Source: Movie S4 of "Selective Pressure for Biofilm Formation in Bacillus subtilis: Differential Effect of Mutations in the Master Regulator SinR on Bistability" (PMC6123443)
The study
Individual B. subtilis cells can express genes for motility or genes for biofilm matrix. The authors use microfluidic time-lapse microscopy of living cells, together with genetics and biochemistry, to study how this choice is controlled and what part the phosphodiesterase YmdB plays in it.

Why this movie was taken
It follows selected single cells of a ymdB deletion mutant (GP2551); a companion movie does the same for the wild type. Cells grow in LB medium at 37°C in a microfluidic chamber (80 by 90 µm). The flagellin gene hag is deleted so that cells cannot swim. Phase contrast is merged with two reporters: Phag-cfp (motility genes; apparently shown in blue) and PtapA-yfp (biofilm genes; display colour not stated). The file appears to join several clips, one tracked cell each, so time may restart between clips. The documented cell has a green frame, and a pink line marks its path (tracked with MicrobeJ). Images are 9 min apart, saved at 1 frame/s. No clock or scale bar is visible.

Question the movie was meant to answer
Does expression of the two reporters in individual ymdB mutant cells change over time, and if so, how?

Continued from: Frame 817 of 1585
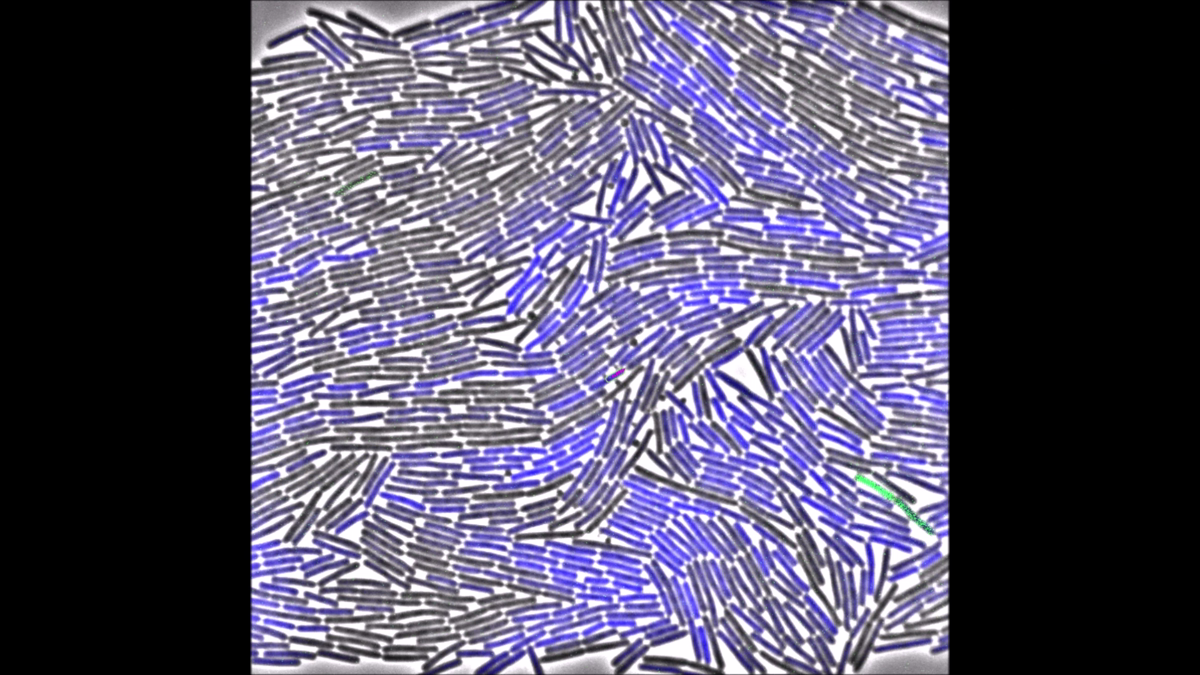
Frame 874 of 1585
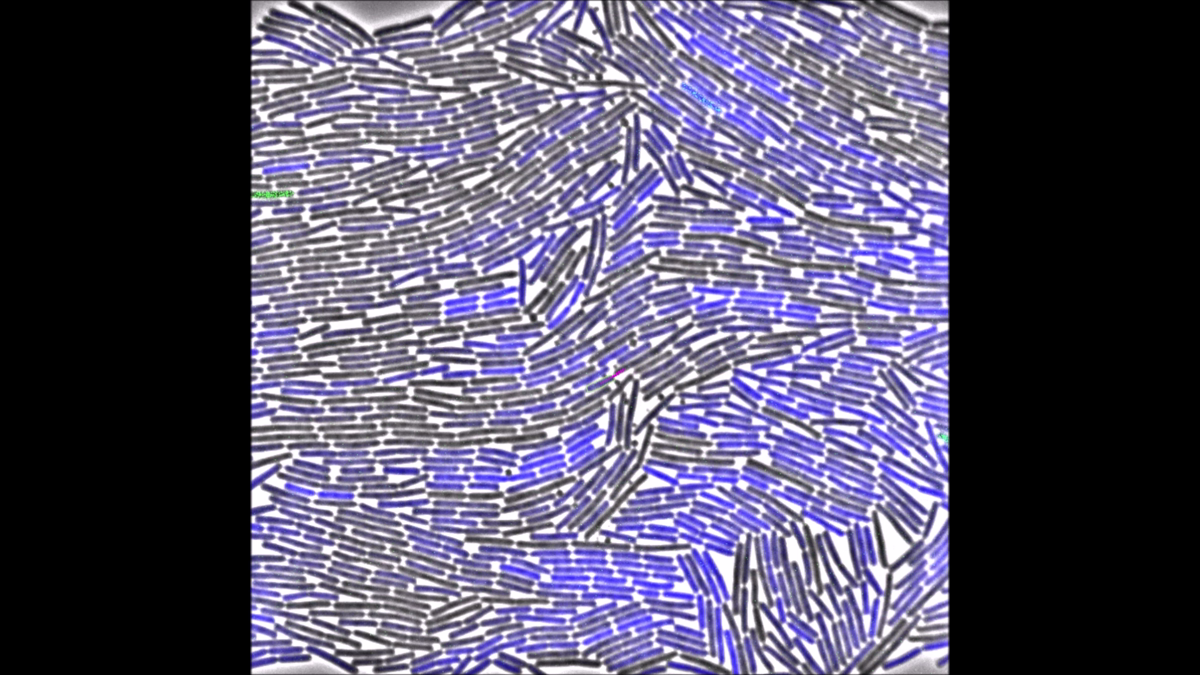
The documented cell is leaving the motility programme, and the matrix programme stays confined to very few cells. Over two new images (about 18 min), Phag-cfp in the tracked rod falls by nearly half, and it gains no PtapA-yfp. A fall that steep matches little or no new *hag* output while growth dilutes stable CFP, probably because its SigD activity has dropped. Much of the left bundle and the files around the rod lose Phag-cfp too, while a compact stack left of centre stays bright and cells toward the right margin gain signal.

The bright PtapA-yfp rod holds its signal until growth pushes it to the edge of view, its dimmer partner leaving first. The faint upper left rod brightens while being displaced, with no Phag-cfp. Its *tapA* output must therefore outpace dilution, probably because SlrR is restraining more SinR.

Late in the interval, a rod within the strongly Phag-cfp positive files at the upper right gains a speckled second tint. If this is early PtapA-yfp, the cell carries both reporters, perhaps because stable CFP outlasts a switch from motility or because exclusion is incomplete; one image cannot decide.

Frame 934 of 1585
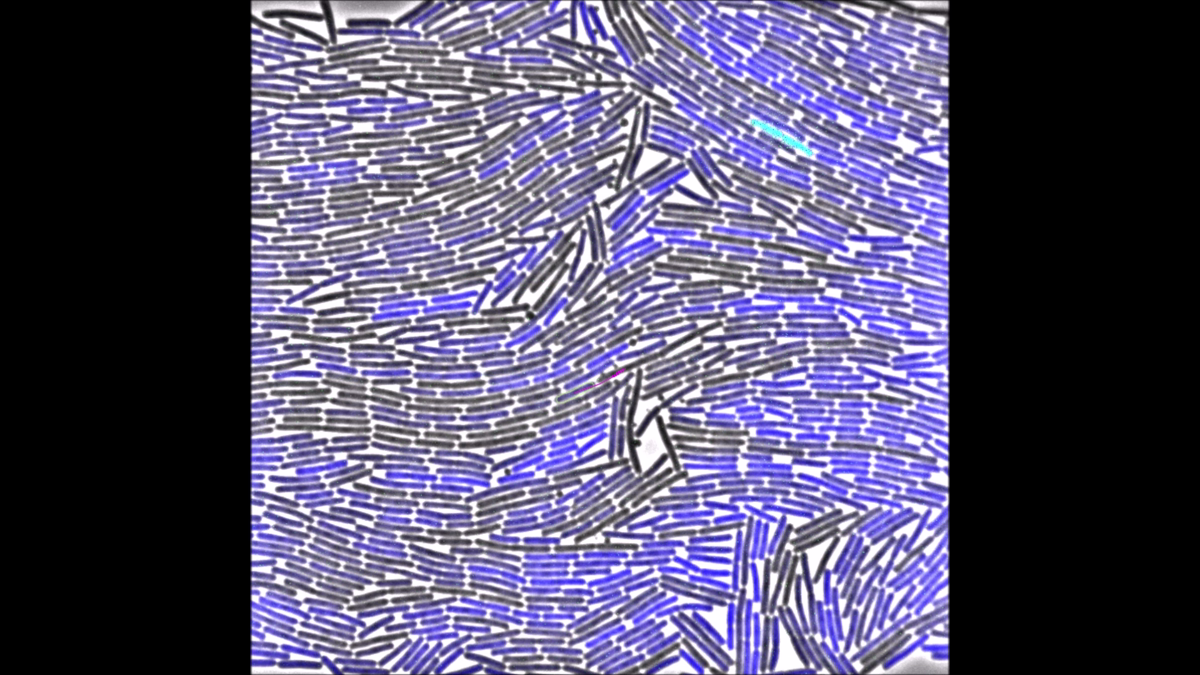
A cell in the motile state now turns on the matrix programme as well. The rod whose second tint I could not judge at the upper right brightens steeply over about 18 min, so the signal was early PtapA-yfp. It keeps Phag-cfp as bright as the brightest neighbours around it, whereas other matrix-positive rods in this colony show little or none, so the second signal is not simply YFP spilling over. Either CFP left from a recent motile state has not yet been diluted, or SigD and the SlrR-SinR switch are active together here; one short interval of growth does not separate these. The matrix signal lengthens with growth and now spans about two rods, perhaps sisters still joined, while adjacent cells do not follow.

Phag-cfp also rises in the lower right bundle, where many dark or weak rods become positive, and in parts of the lower left, while a short dark file beside the central gap stays off. The earlier matrix-positive rods have been pushed from view. The tracked cell moves outward along its file, its Phag-cfp now low, and shows no PtapA-yfp.

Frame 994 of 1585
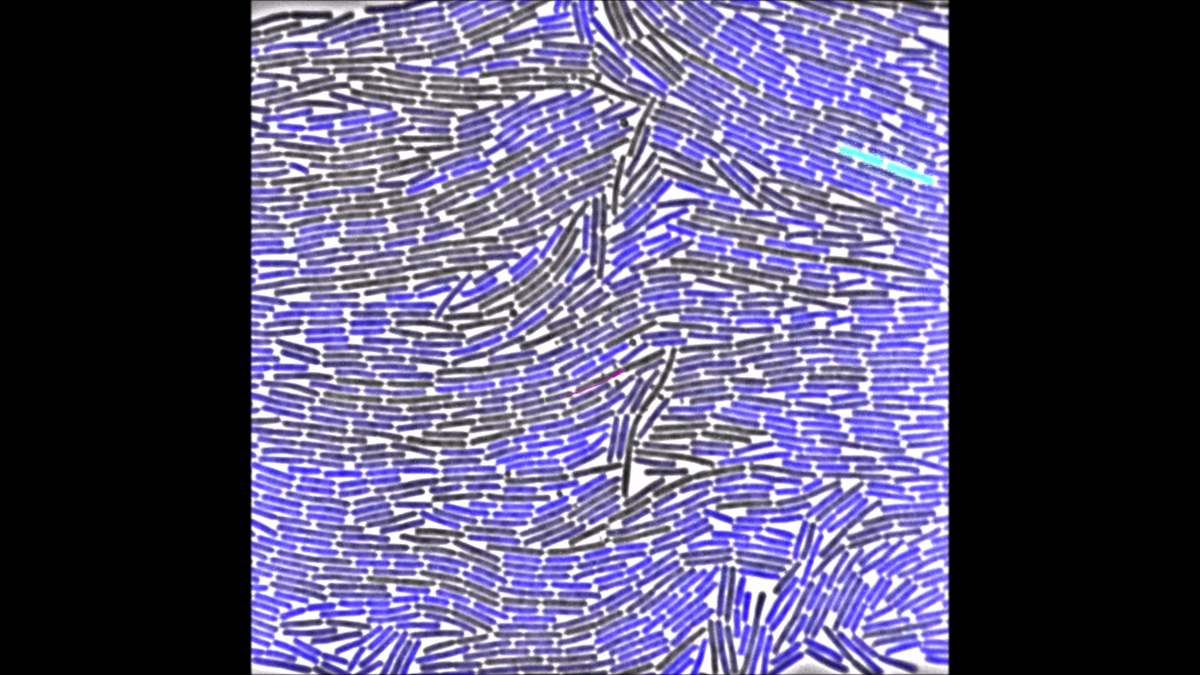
The matrix state passes through a division in a lineage that keeps motility expression on, while motility broadens around it. The PtapA-yfp rod pair at the upper right lengthens by about 40% over about 18 min and now shows a clear gap between two similarly bright rods. Because growth should dilute the reporter, its sustained brightness suggests that *tapA* output continues, probably with SlrR still restraining SinR in both daughters. Phag-cfp in the same cells stays just as bright, where leftover CFP would have lost roughly a third of its concentration. The *hag* promoter is therefore probably still active, and the two programmes overlap in this lineage instead of excluding each other. Adjacent rods stay Phag-cfp positive without following into matrix expression.

Phag-cfp becomes more uniform across the right side and, mainly in the last image, rises through much of the left half. Such a broad rise hints at a shared influence on SigD activity or dilution, added to lineage differences. A global display change is unlikely to explain it all, since the short file beside the central gap grows while remaining dark, as do files at the upper left, and the tracked cell keeps losing Phag-cfp. It shows no PtapA-yfp.

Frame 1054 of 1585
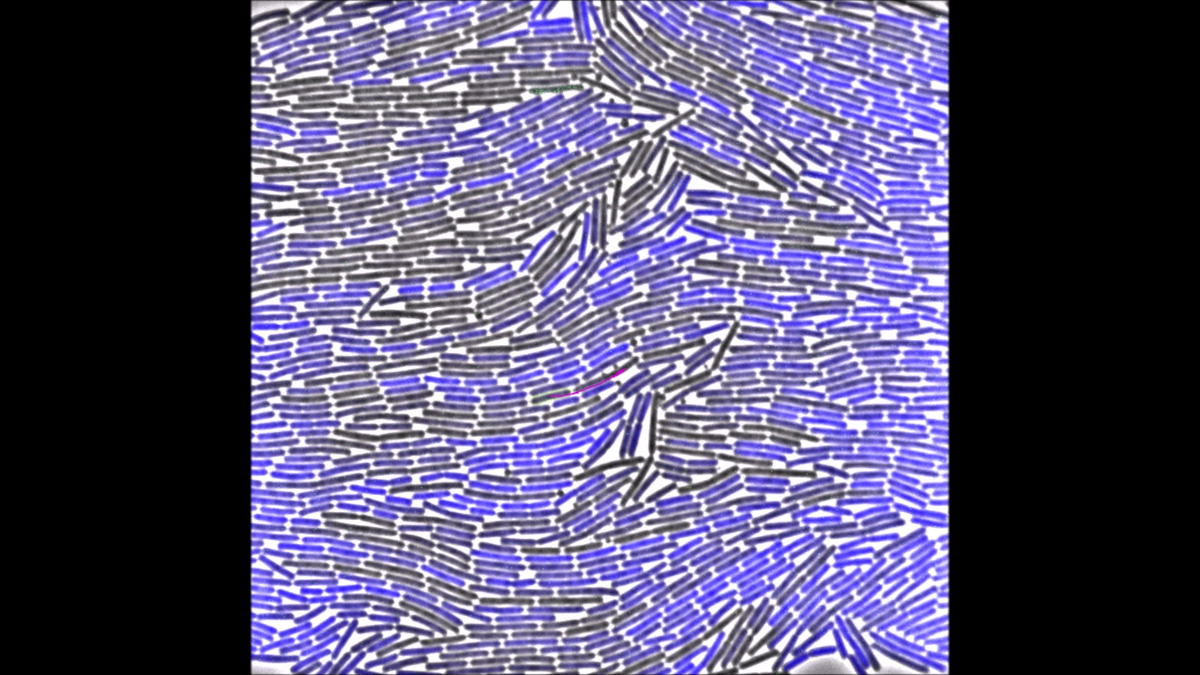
Another matrix switch is starting, again in a lineage without visible motility expression. A rod in the dark file left of the upper junction gains a faint speckled tint that strengthens between the two images. Earlier tints like this grew into PtapA-yfp signal, so this is probably early *tapA* expression. Its neighbours in the file stay silent. Like the earlier rod pair and the upper left rod, this cell enters from a dark state, so matrix entry does not require a recent motile state, and SlrR has probably crossed its threshold in a single cell by chance.

The PtapA-yfp sisters at the upper right are carried out of view by growth over about 18 min, the leading one first. The other still has both reporters bright when last seen, so their later fate is unknown.

Phag-cfp falls through much of the left half while the right margin stays positive. The broad rise I noted there was therefore short-lived, consistent with SigD pulses followed by dilution. The short file beside the central gap remains mostly dark, and the tracked lineage is now nearly without Phag-cfp and shows no PtapA-yfp.

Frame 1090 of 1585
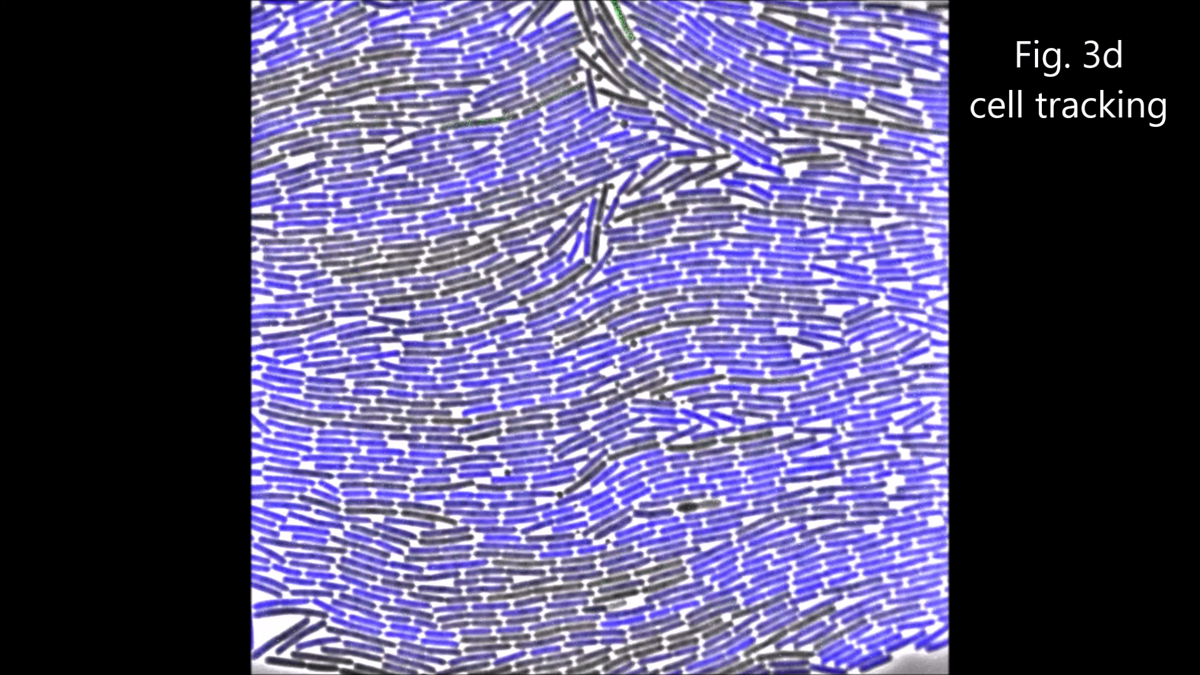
A motility pulse is passing through much of the colony, while matrix entry remains limited to isolated cells. In the one later image before the cut, Phag-cfp rises modestly across the left half, where it had been falling, so *hag* output again outpaces dilution. When tracking stops, the followed rod is nearly dark, with no PtapA-yfp. It had been strongly positive earlier, so it went from motility to a silent state, and leaving motility does not commit a cell to matrix.

A new clip then begins. It shows the same colony about 36 min later, so the sudden closure of the central gap reflects skipped growth. Most cells are now Phag-cfp positive, though bands left of centre and at the lower centre remain dark.

The faint PtapA-yfp in the dark file persists in the same lineage, displaced outward and now spread over two rods, which supports weak *tapA* expression. Another rod, among dark cells at the upper junction, now carries PtapA-yfp as speckles through its body, somewhat stronger in the second image of this clip, and has no Phag-cfp. SlrR is probably rising there. A swollen, phase-dark cell in the lower half may be dying.

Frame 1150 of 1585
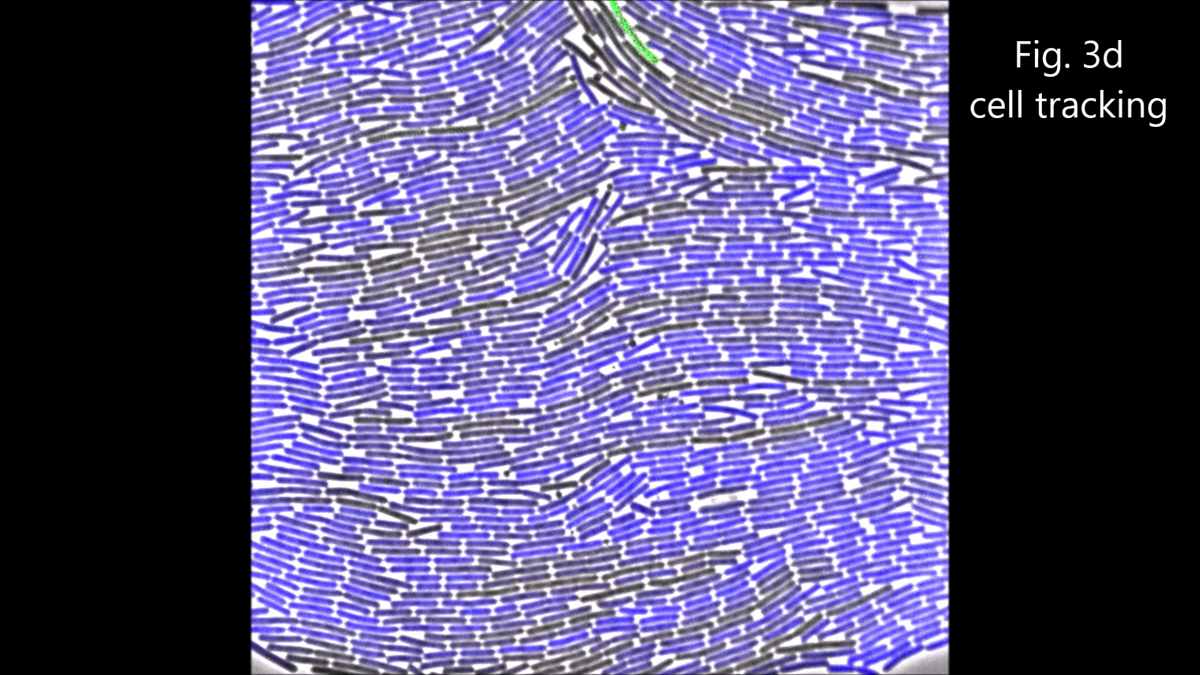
The matrix programme switches on strongly in a short lineage that shows no motility expression. In the tinted rod at the upper junction, PtapA-yfp more than doubles over two new images (about 18 min), from a faint speckle to a signal filling a curved stretch of about one to two rods. The stretch lengthens meanwhile, so *tapA* output clearly exceeds dilution. Phag-cfp stays at background in it, and most cells alongside are dark for Phag-cfp and do not follow. This strengthens the idea that matrix entry need not come from a recent motile state, and that SlrR probably crosses its threshold in single lineages even without YmdB.

The weakly positive lineage on the left goes the other way: as its rods are pushed outward, its PtapA-yfp fades almost to background. Its *tapA* output has therefore fallen below dilution, and its matrix episode looks weak and brief, probably because SlrR did not rise far enough to hold SinR.

Phag-cfp remains widespread, with dark bands persisting beside the matrix lineage and at the lower centre. The swollen cell loses its dark contents, leaving a pale remnant, which supports lysis.

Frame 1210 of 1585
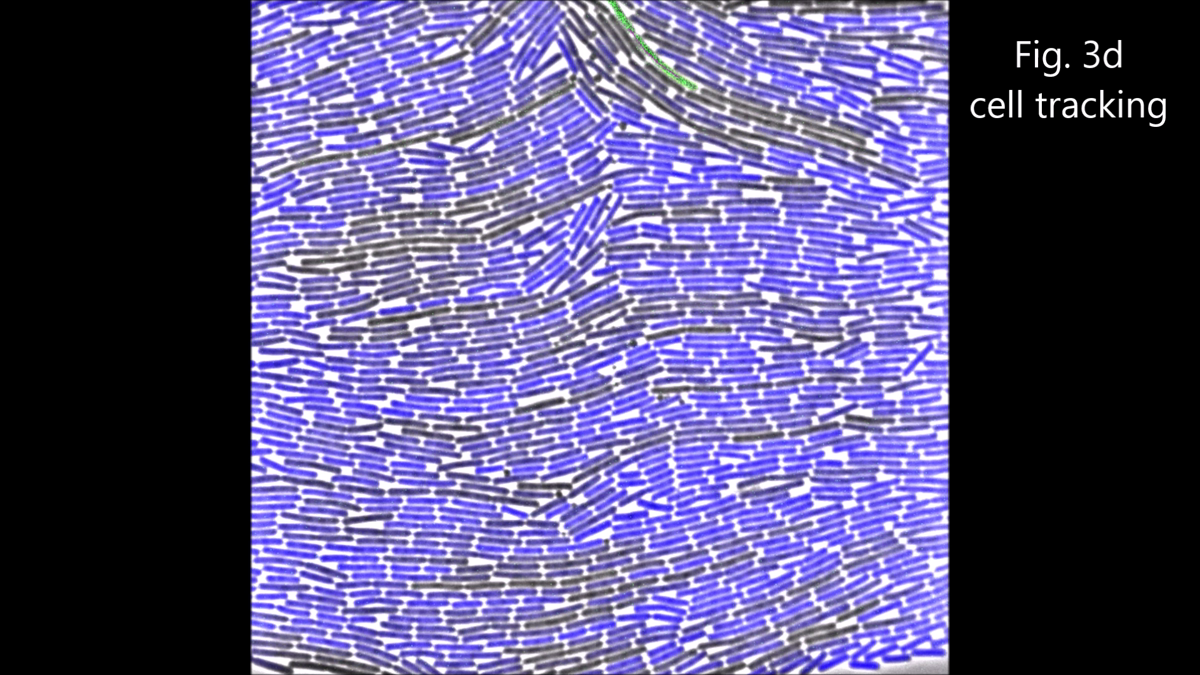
The matrix programme begins to decline in the lineage at the upper junction, soon after it switched on. Over two new images (about 18 min), the PtapA-yfp signal first stays strong as the cells lengthen, then in the last image becomes weaker and more speckled along a stretch roughly half as long again. The concentration falls by about a third, which is what growth and division alone would do to a stable YFP once *tapA* output has nearly stopped. No active loss of the reporter is needed. SlrR has probably dropped and SinR represses again. Unlike the earlier sisters, which stayed bright while in view, this lineage suggests that matrix entry without YmdB can be brief.

The fading cells do not gain Phag-cfp, and the dark band beside them extends outward as its rods grow, so leaving matrix does not bring immediate motility expression. The faint lineage on the left is no longer distinguishable. Elsewhere most cells remain motility-positive, while several files right of centre dim.

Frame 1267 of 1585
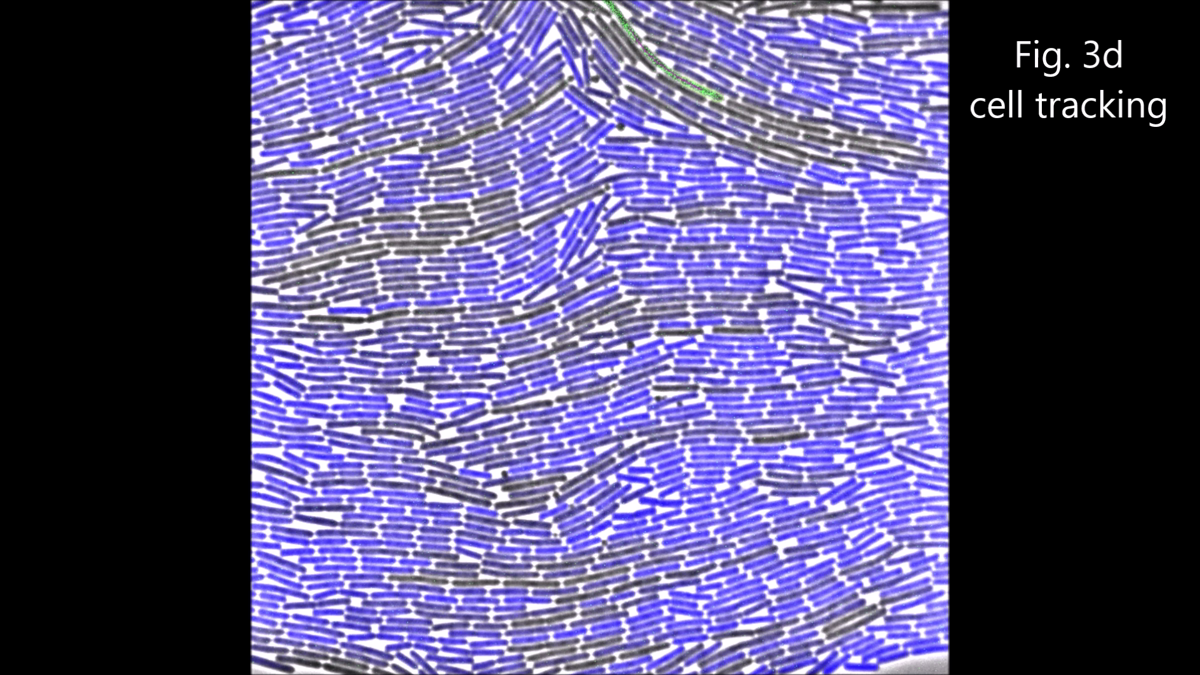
The matrix signal at the upper junction goes on fading as the lineage grows. In the single new image (about 9 min), the file is pushed outward and lengthens by about a fifth, and its PtapA-yfp falls by about a fifth as well, evenly along the file including the leading rod. That is the pace expected if stable YFP is only being diluted, so *tapA* output has probably stopped or become very low, with SinR repressing again. One image cannot exclude a little remaining transcription.

The fading cells show no Phag-cfp. The dark bundle alongside grows toward the right margin without gaining either reporter, and a dark file at left centre likewise extends outward while staying silent. These cells therefore pass the "both off" condition on through growth, probably through low SigD activity with SinR still repressing matrix genes. Phag-cfp stays widespread and almost unchanged elsewhere, so motility output roughly matches dilution.

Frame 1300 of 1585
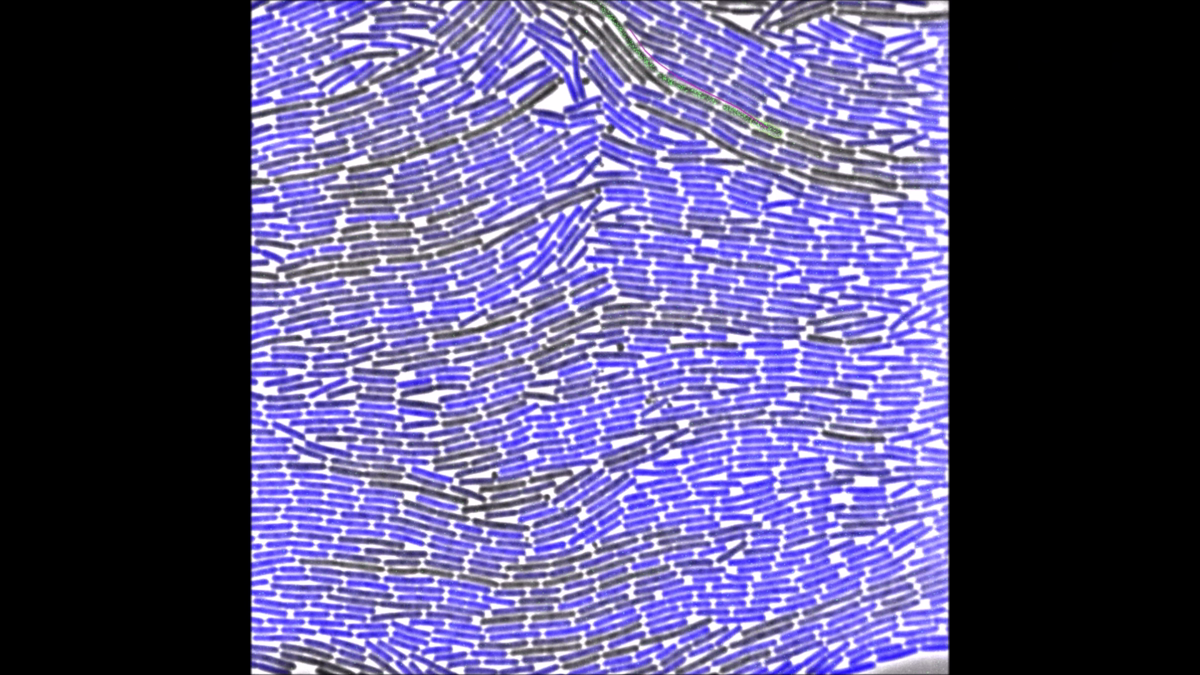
The lineage at the upper junction is leaving the matrix state, or at most keeps very weak *tapA* output. Over two new images (about 18 min), its PtapA-yfp falls to about half, step by step, while the stretch lengthens by about half into a file of several rods. Growth dilution of stable YFP explains most of this fall if SlrR has dropped and SinR represses *tapA* again; the small excess may only reflect how weak signals are displayed. The path line of the documented cell now runs beside this file, so it is the tracked lineage. The faint speckle lies inside the rods themselves and is remaining YFP.

The fading cells gain no Phag-cfp, and neither does most of the dark bundle beside them, so leaving matrix leads first to a silent state. Elsewhere, rods just below the dark left-centre stack gain Phag-cfp modestly, while the stack itself stays off, consistent with SigD pulses timed by lineage.

